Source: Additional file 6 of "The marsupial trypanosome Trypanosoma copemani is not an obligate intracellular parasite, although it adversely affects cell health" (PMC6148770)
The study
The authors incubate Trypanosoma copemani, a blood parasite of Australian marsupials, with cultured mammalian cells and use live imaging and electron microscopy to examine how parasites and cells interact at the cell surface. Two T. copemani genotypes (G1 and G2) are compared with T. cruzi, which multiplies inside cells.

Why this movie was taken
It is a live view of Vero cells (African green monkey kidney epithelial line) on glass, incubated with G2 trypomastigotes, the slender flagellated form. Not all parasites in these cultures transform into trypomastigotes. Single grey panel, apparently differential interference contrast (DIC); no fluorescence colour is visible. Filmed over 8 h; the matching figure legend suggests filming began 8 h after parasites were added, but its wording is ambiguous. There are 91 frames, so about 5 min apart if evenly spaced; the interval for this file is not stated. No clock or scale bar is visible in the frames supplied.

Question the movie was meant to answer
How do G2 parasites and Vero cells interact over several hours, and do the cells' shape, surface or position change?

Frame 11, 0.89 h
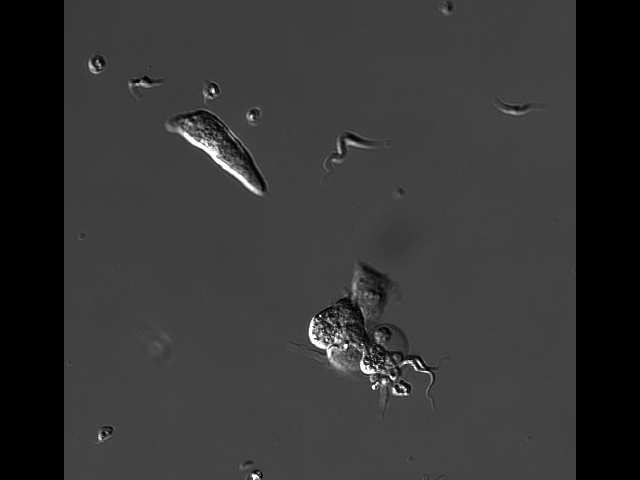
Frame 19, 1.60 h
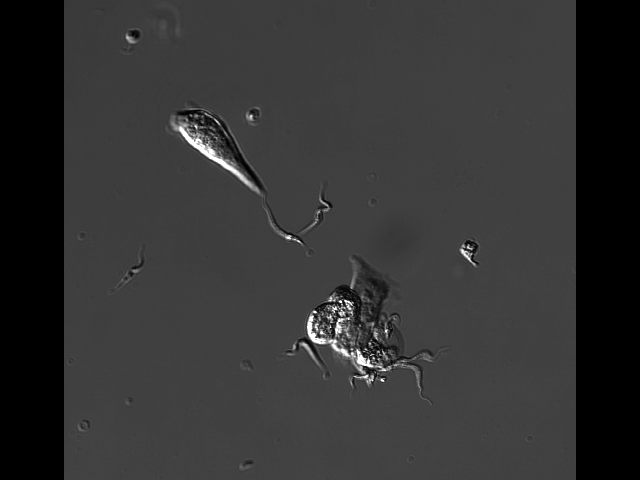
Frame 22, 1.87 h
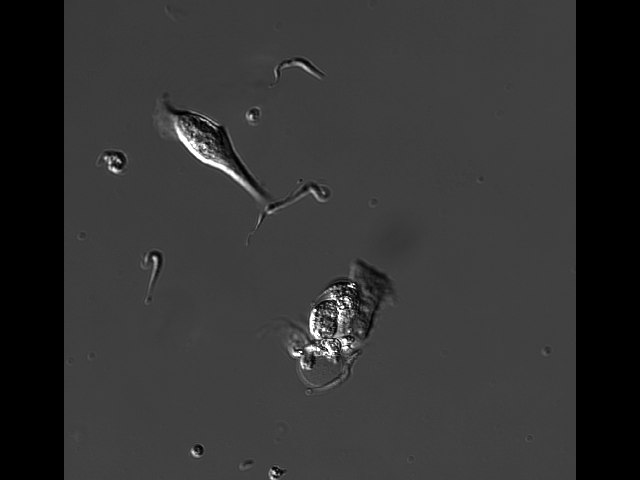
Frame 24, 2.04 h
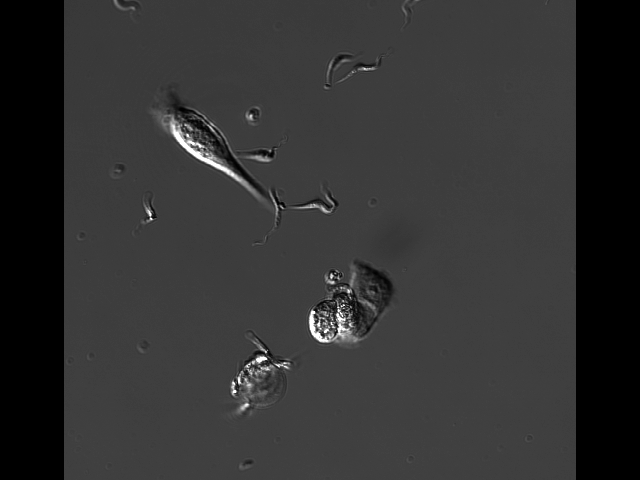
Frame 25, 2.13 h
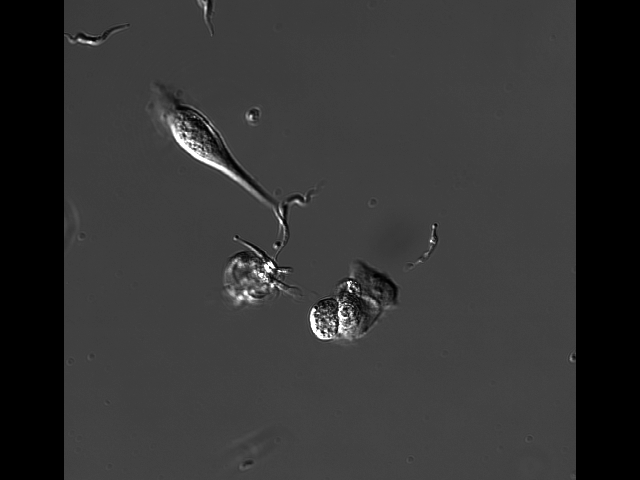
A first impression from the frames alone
Lasting parasite adhesion is concentrated on two damaged cells, while their direct neighbours are left clean. Seen: a clear balloon is present by 0.44-0.53 h, and parasites collect on that cell from 0.62 h. By 4.27 h many sit on the two lobed cells. When these depart, the rounded and flat cells left at 4.36 h carry no obvious attached parasites although they had touched the damaged cells. The flat cell had itself blebbed, so ordinary blebbing does not seem enough to retain them. Inference: a surface state of severely injured cells, such as exposed phosphatidylserine, leaked DNA or debris, may be sticky or attractive. The neighbours are a useful comparison within the same field, but only a few cells are seen, and slender bodies did reach toward the rounded cell around 2.4-3.0 h.

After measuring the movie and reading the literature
Trypanosomes stay for hours on one ballooned cell
In one time-lapse movie, blood parasites of marsupials stayed on a single ballooned, damaged cell for hours while three other cells in view were mostly touched briefly, but whether damage caused the sticking or sticking caused the damage cannot be told.

The key test could not be run: there is no damage marker in this movie and no footage of the hours before it. The nearest substitute, dye entry in a second movie, came out against recruitment by leaky membranes. What follows is a description of one cell.

Slender G2 parasites collect and stay on one ballooned Vero cell. It is heavily blebbed when the movie opens, with no slender body visible on it; a balloon appears at frames 5-7 and parasites arrive at frames 8-11. From frame 8 to 49, 42 of 42 frames show at least one attached slender body, although the cell detaches and is carried round the clump. From about frame 28 it forms one tangle with a second lobed cell, so the second is not an independent case. At frame 50 the tangle has left, and the rounded and flat cells are bare.

"Left clean" is too strong. Parasites touch that pair at frames 35-38 and in about 5 of 42 later frames, never twice running. The elongated cell, intact but blebbing at the start, holds parasites for eight successive frames and has contacts in about 10 of 42. One parasite stays on bare glass for about thirty frames. Swimmers also become fewer after frame 50, and automatic contact counts were unreliable, favouring the elongated cell in frames 8-24. Fig. 6 labels suggest about 10 min per frame, hence a stay near 7 h.

In the dye movie, dye-positive nuclei tend to lie in more textured, crowded surroundings (0.129 against 0.053). At five dye-onset sites the score was already high before dye, then rose slightly at three and fell at two. Blebs inflate that score. One cell ballooned and took dye with few parasites visibly on it. The parasite-free movie cannot test the point.

The authors show this cell in Fig. 6 and read attachment as the cause of detachment. Here blebbing precedes visible attachment, but unfilmed earlier contact could reverse that. I favour a loop of damage, longer contact and tangling at about 45%, as inference. Wounding during T. cruzi entry and posterior anchoring of trypanosomes, even to glass, are known. What remains new is small: a contact-time contrast around one damaged cell, and a thread of unknown nature on which parasites lay before reaching it.

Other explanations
1. Attachment first, damage second (authors' reading), about 25%. For: almost three-fold more dye-positive cells with G2 trypomastigotes, high ring score before dye, blebs at attachment sites by SEM. Against: severe blebbing here with no visible parasite in frames 1-7; earlier contact not filmed.
2. Damaged surface is sticky (phosphatidylserine, DNA, debris), about 12% alone. For: order in frames 1-11. Against: file 4 site D, elongated cell's 8-frame contact; no marker.
3. Parasite-to-parasite clumping after a chance first attachment, about 10% alone. For: floating clumps in file 4, the tangle in frames 25-49. Against: first arrivals collect at the blebbed cell.
4. Chance, geometry or falling supply, about 8%. The ballooned cell is at the outer side of the clump; area not corrected; one cell only. Supply falls after frame 50 but cannot explain frames 8-49.

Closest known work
NEAREST, opened: PMC6148770 (the source). Same movie, same cell, multiple attachment, blebbing and detachment, read as attachment causing damage. Left as new: a by-eye contact-time contrast between one damaged cell and three others, blebbing visible before visible attachment, and a thread.
PMC3730053, opened by keyword: review; T. cruzi trypomastigote entry wounds the host membrane and exploits its repair. Link between wounding and parasite contact, but invasion rather than lasting outside adhesion.
PMC6759355, opened by keyword: T. carassii anchors by its posterior end to red cells, leukocytes, vessel wall and glass. Similar attachment, including to glass; no damage comparison in the passages read.
Search abstracts only: PMC7725609 (wound-repair endocytosis and invasion), PMC10032539 (nanotubes attaching T. cruzi epimastigotes, a lead for the thread), PMC4884851 (T. vivax on red cells).
Nine searches of titles and abstracts found no paper comparing dwell on damaged and intact touching cells; this is a limited search.

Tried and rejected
Automatic near-cell counts: rejected in both directions, numbers given in the observation. Image shift by correlation: failed, no stable features in the window. Ring score around dye sites: kept as weak association only; blebs raise it, five sites, one near an older dye-positive cell, repeated observations not independent. Rejected claims: neighbours strictly clean (frames 35-38, 18-25); two independent damaged cells (tangled from about frame 28); long dwell as proof of damage-dependent stickiness (glass-bound body, about 30 frames); leaky membrane as the recruiting signal.

